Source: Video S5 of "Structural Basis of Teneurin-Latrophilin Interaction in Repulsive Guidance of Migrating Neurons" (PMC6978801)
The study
The authors solve structures of the cell-surface receptor Teneurin bound to its partner Latrophilin, design mutants that cannot bind, and test these proteins in young neurons of the embryonic mouse cortex.

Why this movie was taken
Mouse embryos were electroporated in utero at E15.5 with mCherry (control neurons) together with a plasmid giving Ten2 plus GFP, or Ten2LT plus GFP (Ten2LT is a mutant that does not bind Latrophilin). Brains were cut into 300 µm slices at E17.5 and filmed live by confocal microscopy. Two movies follow each other: mCherry and Ten2 first, then mCherry and Ten2LT, with at least one title card. Drawn lines are tracks of single neurons: red, mCherry control; green, Ten2 or Ten2LT. One track also looks yellow, which is not explained. One image every 20 min; the printed clock appears to be hours:minutes. Scale bar 100 µm. Cortical layers are not labelled in the frame checked.

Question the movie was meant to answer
Does extra Ten2, or Ten2LT, affect how neurons move in the slice compared with control neurons?

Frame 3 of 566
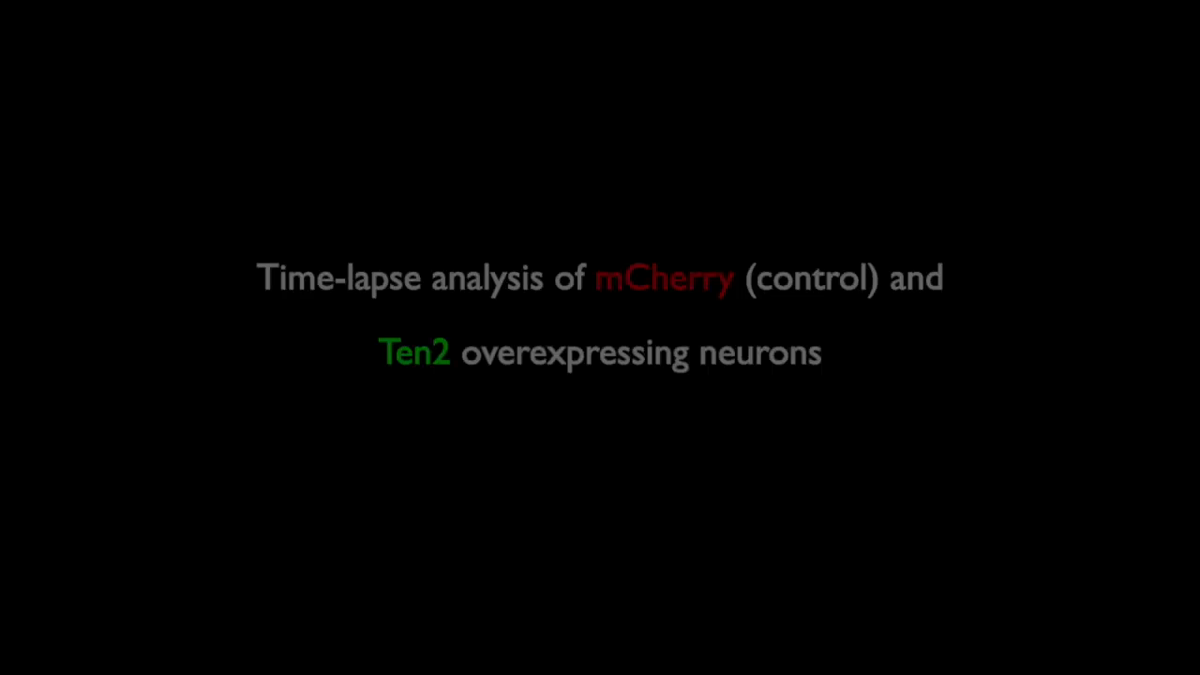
Newborn cortical neurons, made in the germinal zones lining the ventricle, are the system here. From other work, cells labelled at E15.5 mostly become upper-layer pyramidal neurons: after a multipolar phase in the subventricular and intermediate zones, they turn bipolar and climb along radial glial fibres toward the cortical plate. Each extends a leading process, then the centrosome and nucleus are pulled forward in jumps by microtubule motors and actomyosin, so normal progress is saltatory. Grip must be balanced, since too little adhesion gives no traction and too much, or a repulsive signal, stalls the cell.

Teneurin-2 is a large transmembrane receptor whose extracellular domain binds Latrophilin, an adhesion GPCR, on neighbouring cells. Ten2 neurons carry extra receptor and GFP, while mCherry neurons in the same slice serve as controls, sharing its tissue and culture conditions. If extra Ten2 alters speed or path through Latrophilin, the Ten2LT mutant, filmed later, should lose that effect; if both proteins act alike, another partner or overexpression itself is more likely.

No neurons are visible yet: this frame is a title card announcing the mCherry and Ten2 comparison, so their positions, shapes and movement at the start remain unknown.

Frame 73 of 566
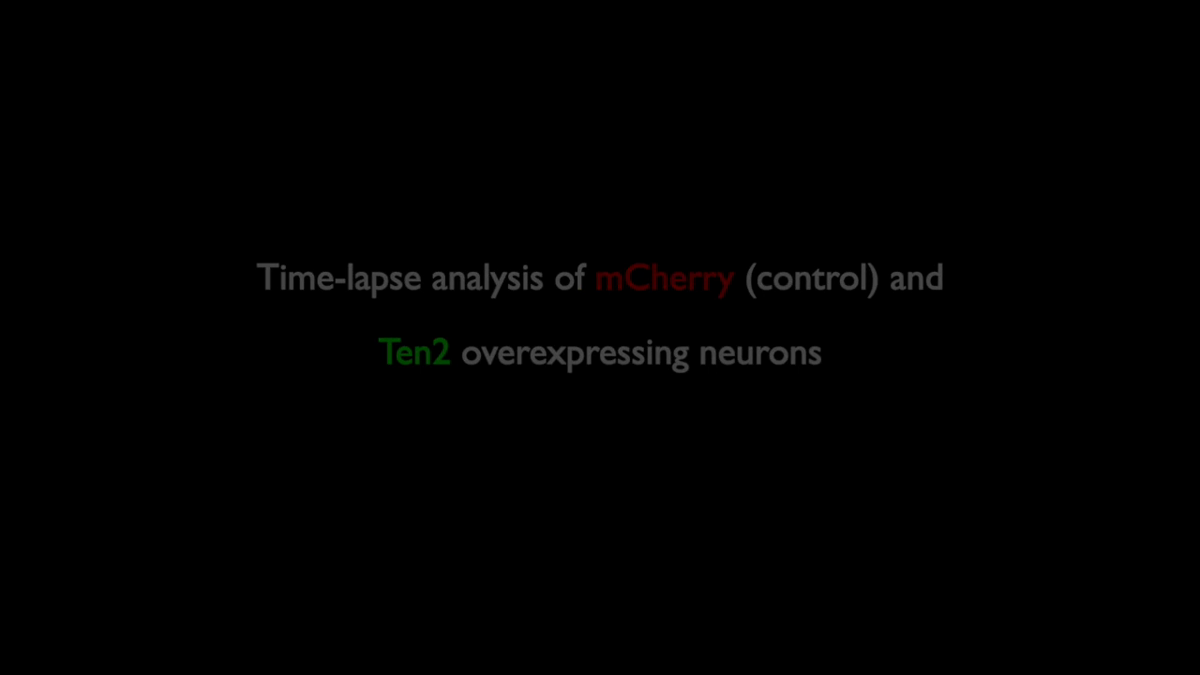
The neurons are still out of view, so nothing can be said yet about their movement. The title card only brightens and fades over this interval, and no slice time has been shown passing.

One point about the cells matters before they appear. By slicing at E17.5, electroporated neurons have had about two days to make and display extra Ten2, so any effect on early steps, such as leaving the germinal zone or turning bipolar, may already have shaped where they start. A fair comparison therefore needs control and Ten2 neurons at similar depths and stages. Because the plasmids were delivered together, some cells probably took up both, and a neuron with mCherry is a clean control only if it lacks GFP.

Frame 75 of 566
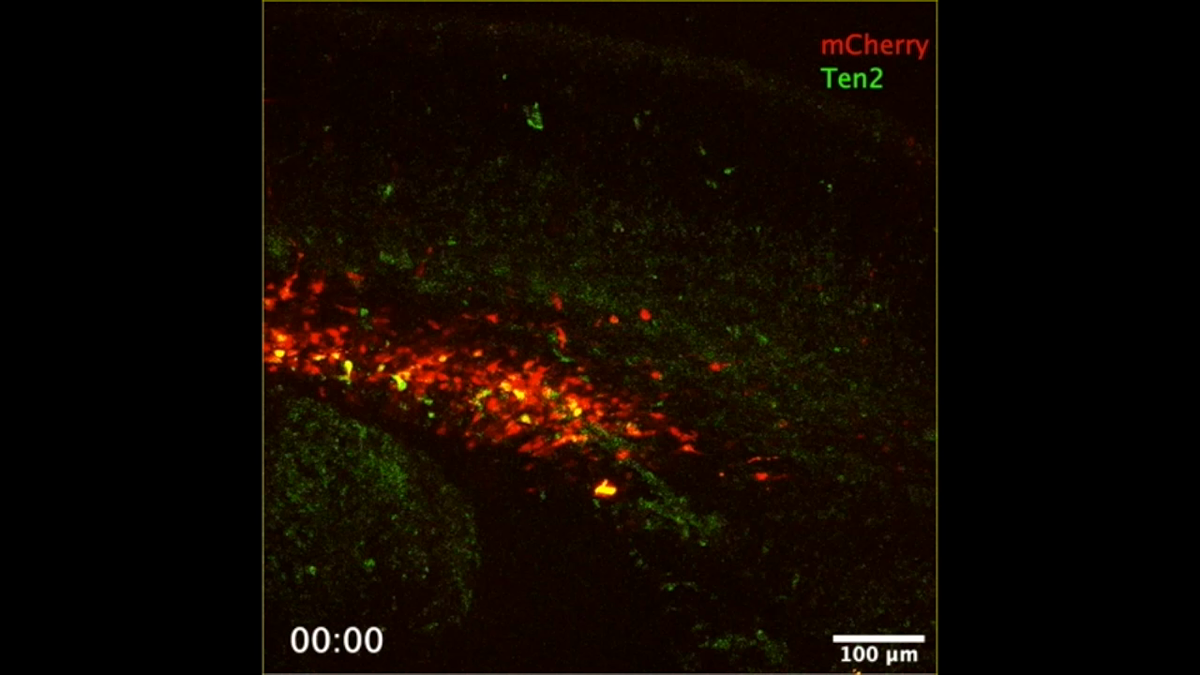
Most labelled neurons are still at the start of their climb, packed in a deep band roughly 100 µm thick and about 400 µm below the pial edge. This is probably the subventricular and lower intermediate zone, where multipolar cells gather before turning bipolar. Many have short, obliquely lying bodies, and only a few mCherry neurons sit ahead of the band, some elongated toward the pia.

Most bright GFP-positive cells also carry mCherry, which supports the earlier suspicion of double uptake, so mCherry-only neurons must serve as controls. These double-positive cells lie mainly within or below the band, while the leading cells are mostly mCherry alone. Extra Ten2 may already have delayed exit, but they are few, and a single time point cannot separate delay from later birth or chance.

The faint, grainy GFP-channel signal through the unlabelled tissue is probably autofluorescence. At 00:00, no movement can be judged.

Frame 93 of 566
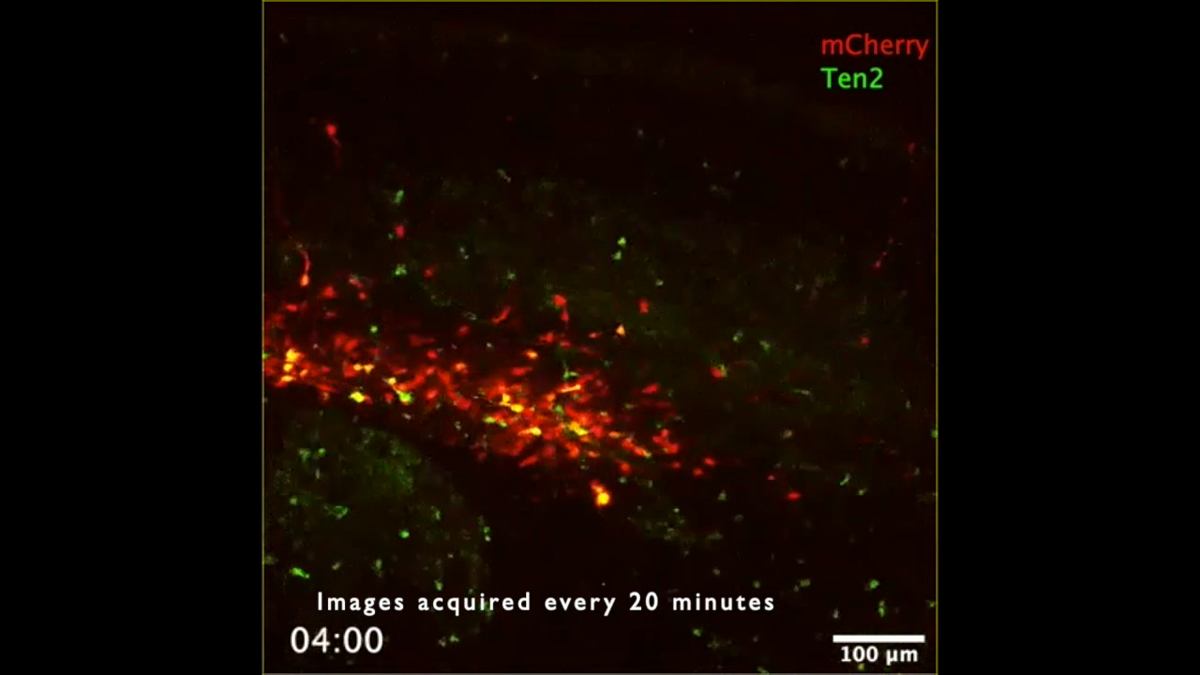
Most labelled neurons remain in the deep band over these four hours, so they appear to be exploring rather than climbing. GFP/mCherry double-positive cells at its lower edge swing, lengthen and shorten without advancing toward the pia, which fits multipolar cells extending and retracting processes before committing to a direction. Many mCherry-only neighbours also stay put, so this does not yet show a Ten2 effect.

A few mCherry neurons are further along. One above the band keeps a long pia-directed process while its soma barely moves. Another, beyond the band's far end, travels about 35 µm along the band's plane. It does little more than shift with the settling tissue at first, then moves fairly steadily at about 15 µm per hour from 02:00, a tangential movement that multipolar neurons are known to make without following radial fibres [PMC7527468]. The mCherry cell that appears high in the cortex has no visible path from the band and probably entered the focal plane.

Small GFP-channel spots now dot even unelectroporated tissue below the band; these are probably autofluorescent microglia or debris, not Ten2 neurons.

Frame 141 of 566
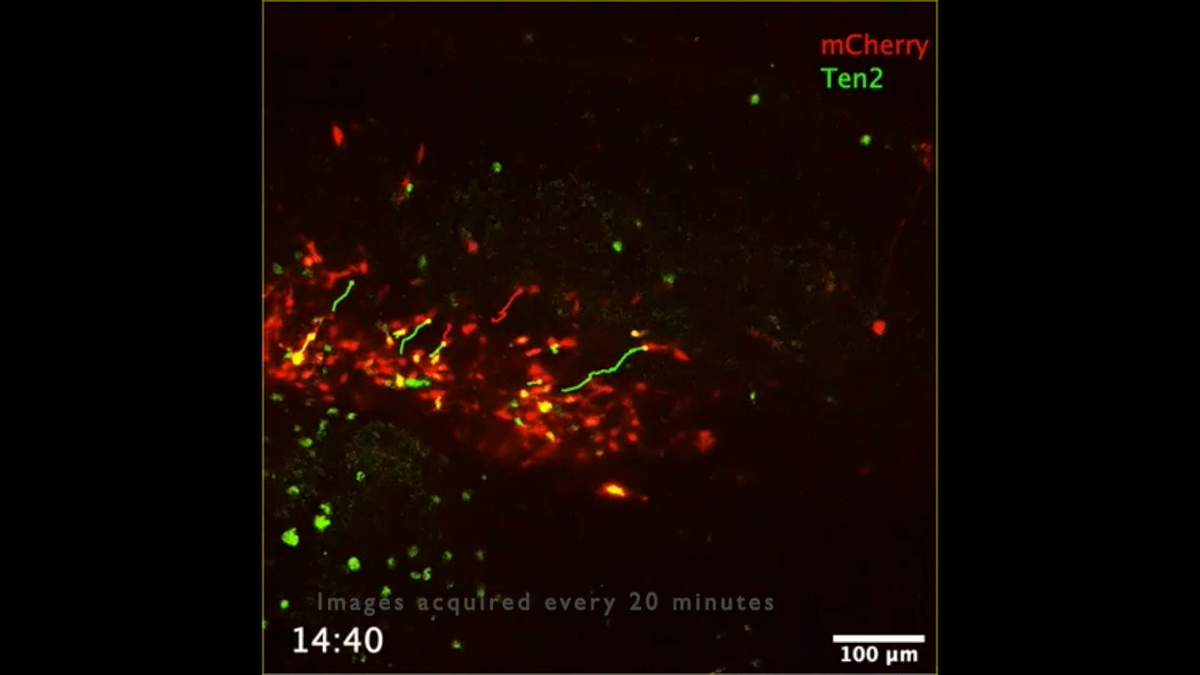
Some neurons have now left the exploratory phase and begun climbing, including ones carrying Ten2, so extra receptor does not block exit from the band. One Ten2 neuron travels about 100 µm obliquely toward the pia in under 11 h: it moves quickly until about 07:20, barely advances to 10:00, gains about 30 µm by 11:20, rests, then steps again. That rhythm fits leading-process extension followed by nuclear jumps, while its oblique path suggests side-stepping or a tilted fibre. Other Ten2 neurons start later and cover about 40 µm, and an mCherry control tracked from about 12:40 reaches more than 50 µm. With different start times, track length alone cannot rank their speeds.

Commitment remains uneven. Many double-positive cells stay deep, and the isolated one below the band swings its processes toward the band's plane with little net travel, while the band loosens as some mCherry cells leave.

GFP-channel bodies in deep, unelectroporated tissue round up and brighten, probably reactive microglia or dying cells responding to slicing.

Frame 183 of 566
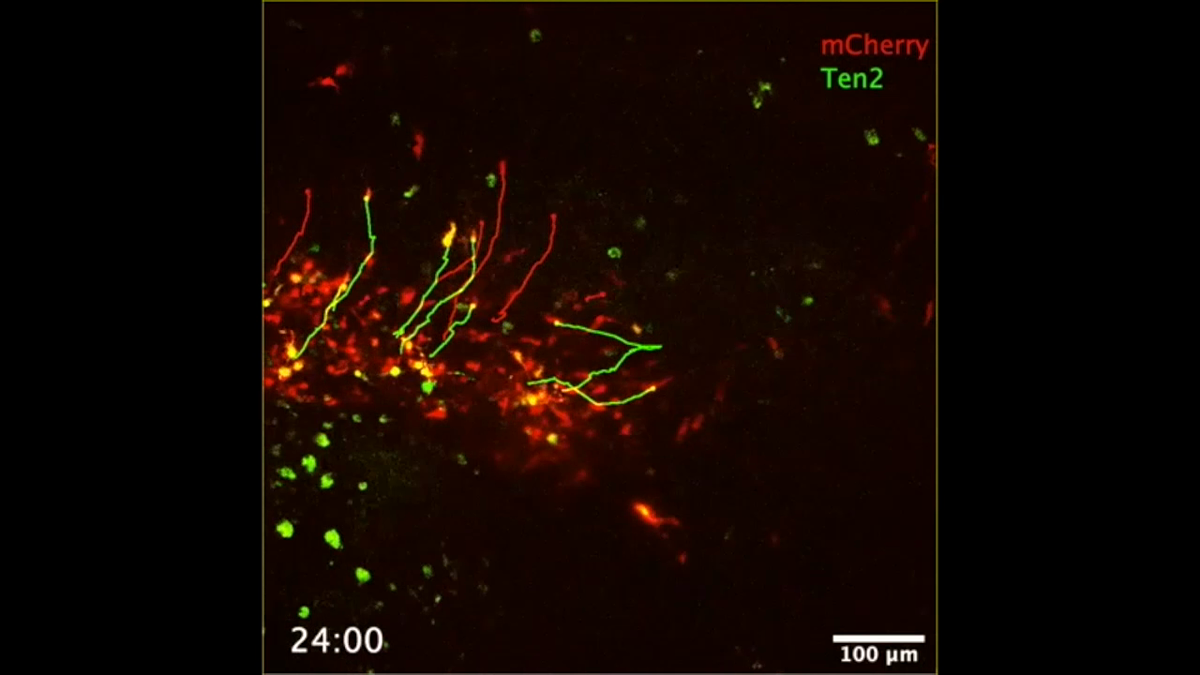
Radial climbing now dominates in the middle of the band, where Ten2 and control neurons take near-parallel paths toward the pia, probably along shared radial glial fibres. Over these 9 h 20 min, one mCherry neuron gains about 180 µm and another about 85 µm, while three nearby Ten2 neurons gain roughly 95, 100 and 50 µm. The ranges overlap in too few cells to establish slowing. Ten2 neurons can still jump: one barely moves from 20:40 to 22:20, then advances about 45 µm by 24:00, as expected when the nucleus catches up with its leading process.

Direction differs more at the band's far end. The oblique Ten2 neuron turns back by about 18:00, its leading process pointing the new way ahead of the soma, and runs over 100 µm back in small successive steps, mostly parallel to the band, so a tilted fibre no longer explains its path well. A second Ten2 neuron travels about 120 µm along the band, and the isolated double-positive cell below it creeps about 45 µm further from the band. Multipolar neurons normally move tangentially without radial fibres [PMC7527468], so these cells may simply not have become radial; weakened guidance by extra receptor is a guess, since no control is tracked there.

High in the cortex, an mCherry neuron climbs until about 17:40, then stalls, perhaps nearing its destination.

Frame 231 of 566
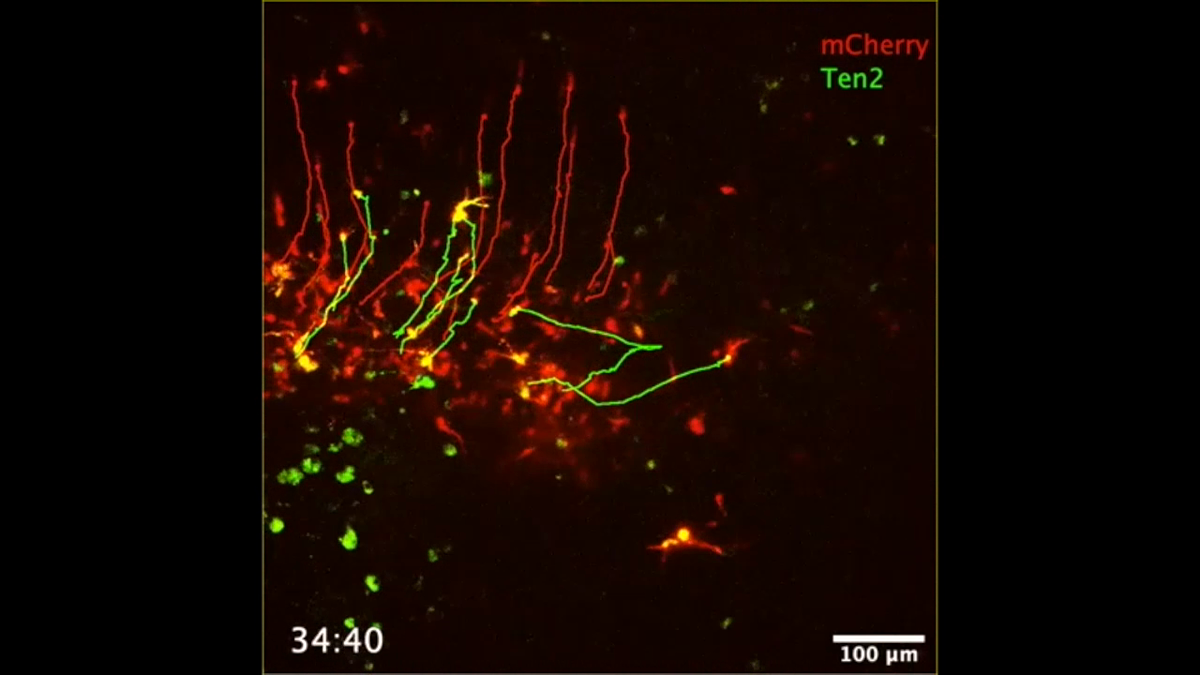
The two populations now separate: controls keep climbing while the leading Ten2 neurons largely stall. Four already-tracked mCherry neurons gain roughly 85-150 µm, and another, whose track has only just begun at 24:00, gains about 200 µm. In contrast, the earlier Ten2 climbers gain at most about 30 µm. Pausing alone does not distinguish them, since one control waits until 27:20 and then jumps about 50 µm, but these Ten2 neurons do not resume.

Two of them meet instead. The smaller one stops climbing beside its brighter neighbour, a faint link joins them by 30:00, and its track ends on the neighbour's soma at 30:40, after which the bodies cannot be told apart. Long sideways branches then grow from the pair. Ten2-expressing cells stick to each other in culture [PMC13269823], so Ten2-Ten2 contact could hold them as readily as Latrophilin.

Newly tracked controls near the returning Ten2 neuron climb radially, so a usable path exists there. That neuron and the one travelling along the band both nearly stop near 27:20-28:00; the latter later turns its leading process pia-ward without its soma following.

Motility itself is intact: later-starting Ten2 cells gain about 50 and 100 µm, and the isolated deep cell moves another 50 µm away from the band. Overexpression stress remains possible until Ten2LT is seen.

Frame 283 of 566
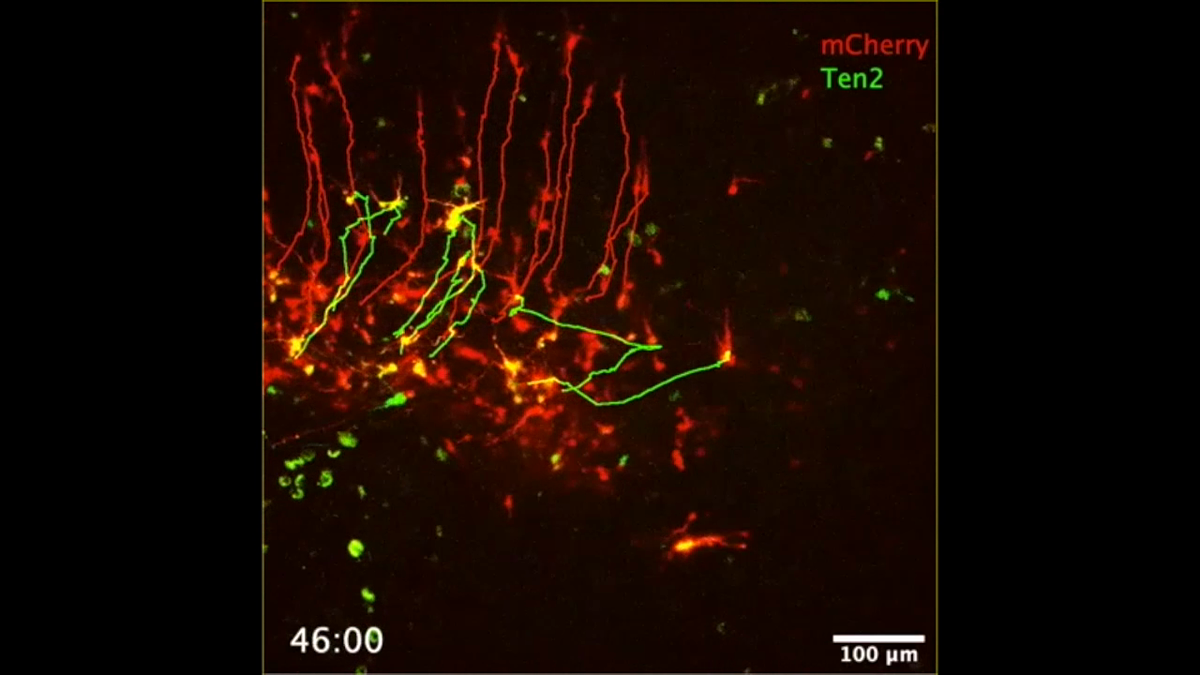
Controls keep climbing while Ten2 neurons pile up at a shared depth, so the stall now looks tied to position, although too few cells are tracked to be sure. The control leaders gain only about 25-45 µm, perhaps slowing near their destination, while several followers advance roughly 65-130 µm, most through the depth where Ten2 cells stop.

The leading Ten2 somata barely move. One follower, after waiting, veers mostly sideways by about 55 µm, especially after 42:20, and ends touching a newly tracked Ten2 neuron that climbed about 30 µm and stopped there by 40:00. This is the second such meeting. The joined Ten2 pair grows a second long sideways process opposite the first without moving its somata, and the far-end cell holds a pia-directed process, again without following it.

Deep to the band, a GFP-bright cell with little mCherry, probably a neuron that took up mainly the Ten2 plasmid, extends a process of about 60 µm away from the pia, and its soma follows by about 35 µm. Ten2 cells can therefore still extend and move, which argues against general sickness. Contact between Ten2 neurons, a repulsive or overly adhesive cue on cells or fibres higher up, possibly Latrophilin, or early differentiation could each hold the stalled ones; Ten2LT should help decide.

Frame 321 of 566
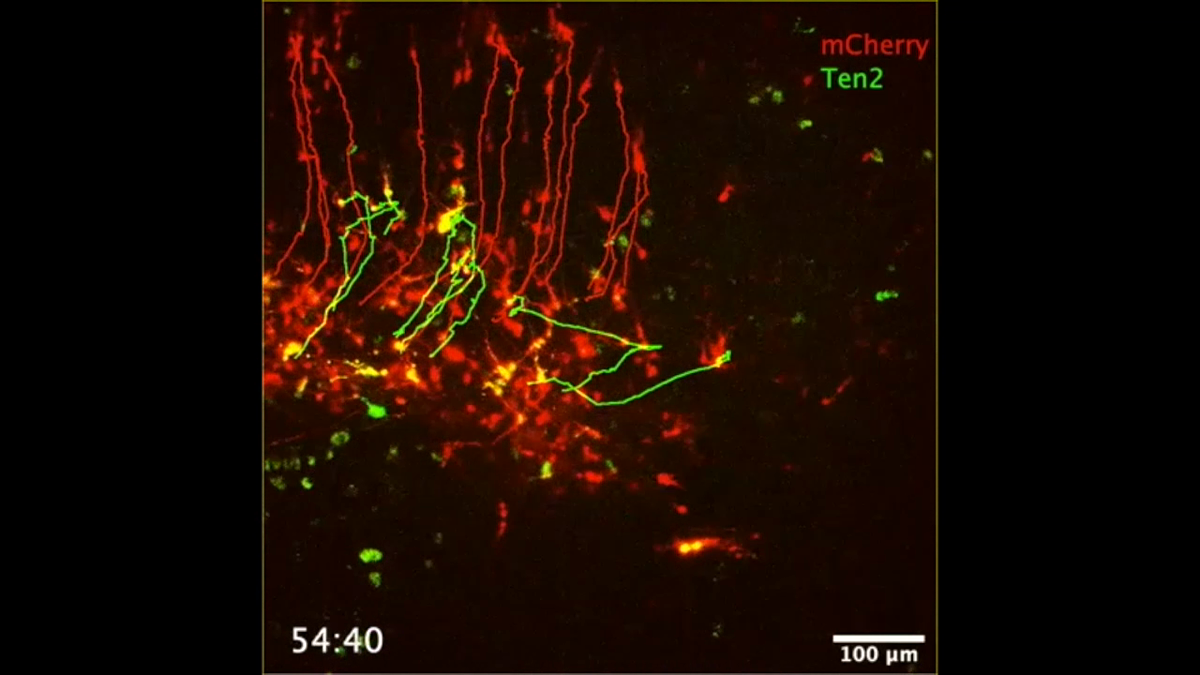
Control neurons still climb while Ten2 neurons hold their stalled depth, but the whole system is slowing. Three mCherry followers gain roughly 45-65 µm and come level with the leaders, which barely advance; they are probably stopping near their destination, though slice decline could also contribute. The leading Ten2 somata shift by no more than about 15 µm, mostly sideways.

Their processes still change. The joined Ten2 pair withdraws its long lateral branches between about 48:00 and 51:40, then puts out one short pia-directed process, yet neither soma resumes climbing; recovering a direction is not enough to restart the nucleus within these hours. Another Ten2 neuron keeps a pia-directed process without its soma following, while the far-end cell shows a splayed tuft. The GFP-bright cell deep to the band moves a further 20-25 µm along the process it pointed away from the pia.

Deep in the band, double-positive processes become beaded from about 51:40, and a deep mCherry process also breaks into beads, suggesting degeneration or light damage. This weakens the earlier argument against sickness for these last hours, but the Ten2 stall began about a day before beading is evident.

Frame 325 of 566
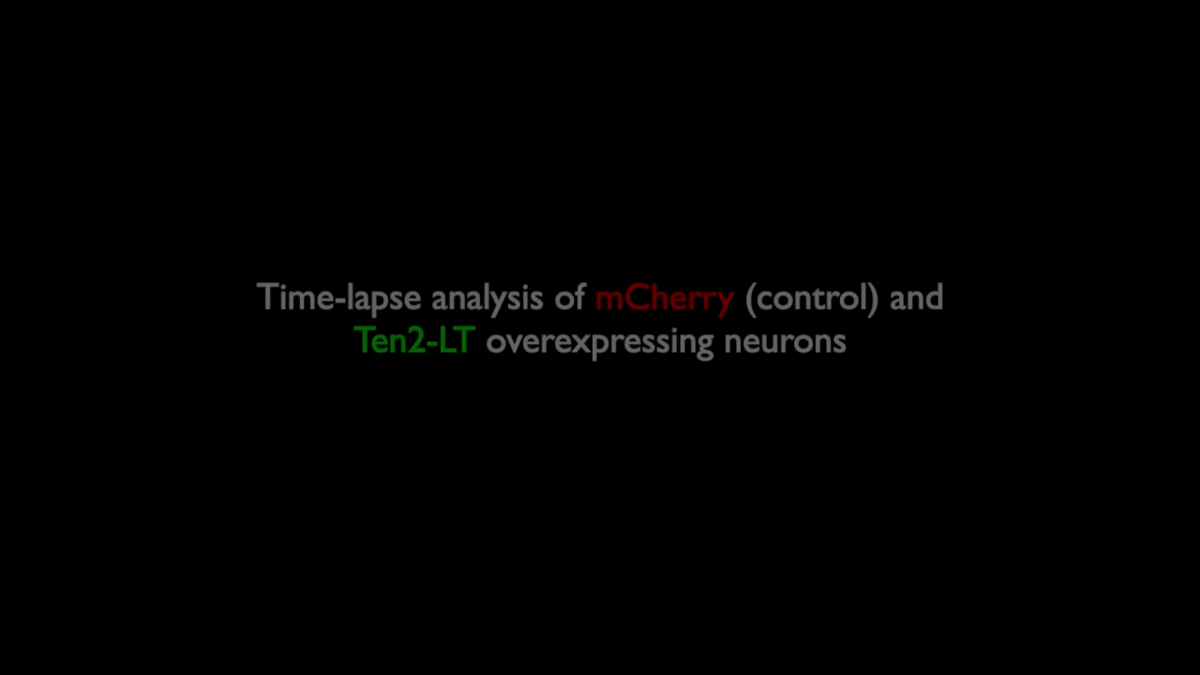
No neurons are in view: the Ten2 recording has ended and a title card introduces mCherry and Ten2LT, so nothing can yet be said about the mutant. At the last time point seen, 54:40, the leading Ten2 somata rest roughly 150 µm above their starting points, while the leading controls sit almost 200 µm beyond them, nearer the pia.

That gap sets the test. If Latrophilin binding causes the stall, Ten2LT neurons should climb through the equivalent depth with their own controls, keeping a single pia-directed process. If they also stop or turn sideways, another Ten2 interaction, such as Teneurin-Teneurin contact, or overexpression stress becomes more likely. A rescue would be convincing only if Ten2LT reaches the cell surface at levels similar to Ten2, which GFP brightness alone cannot show. Because slices may differ in health and starting stage, Ten2LT cells should be judged first against mCherry neighbours.

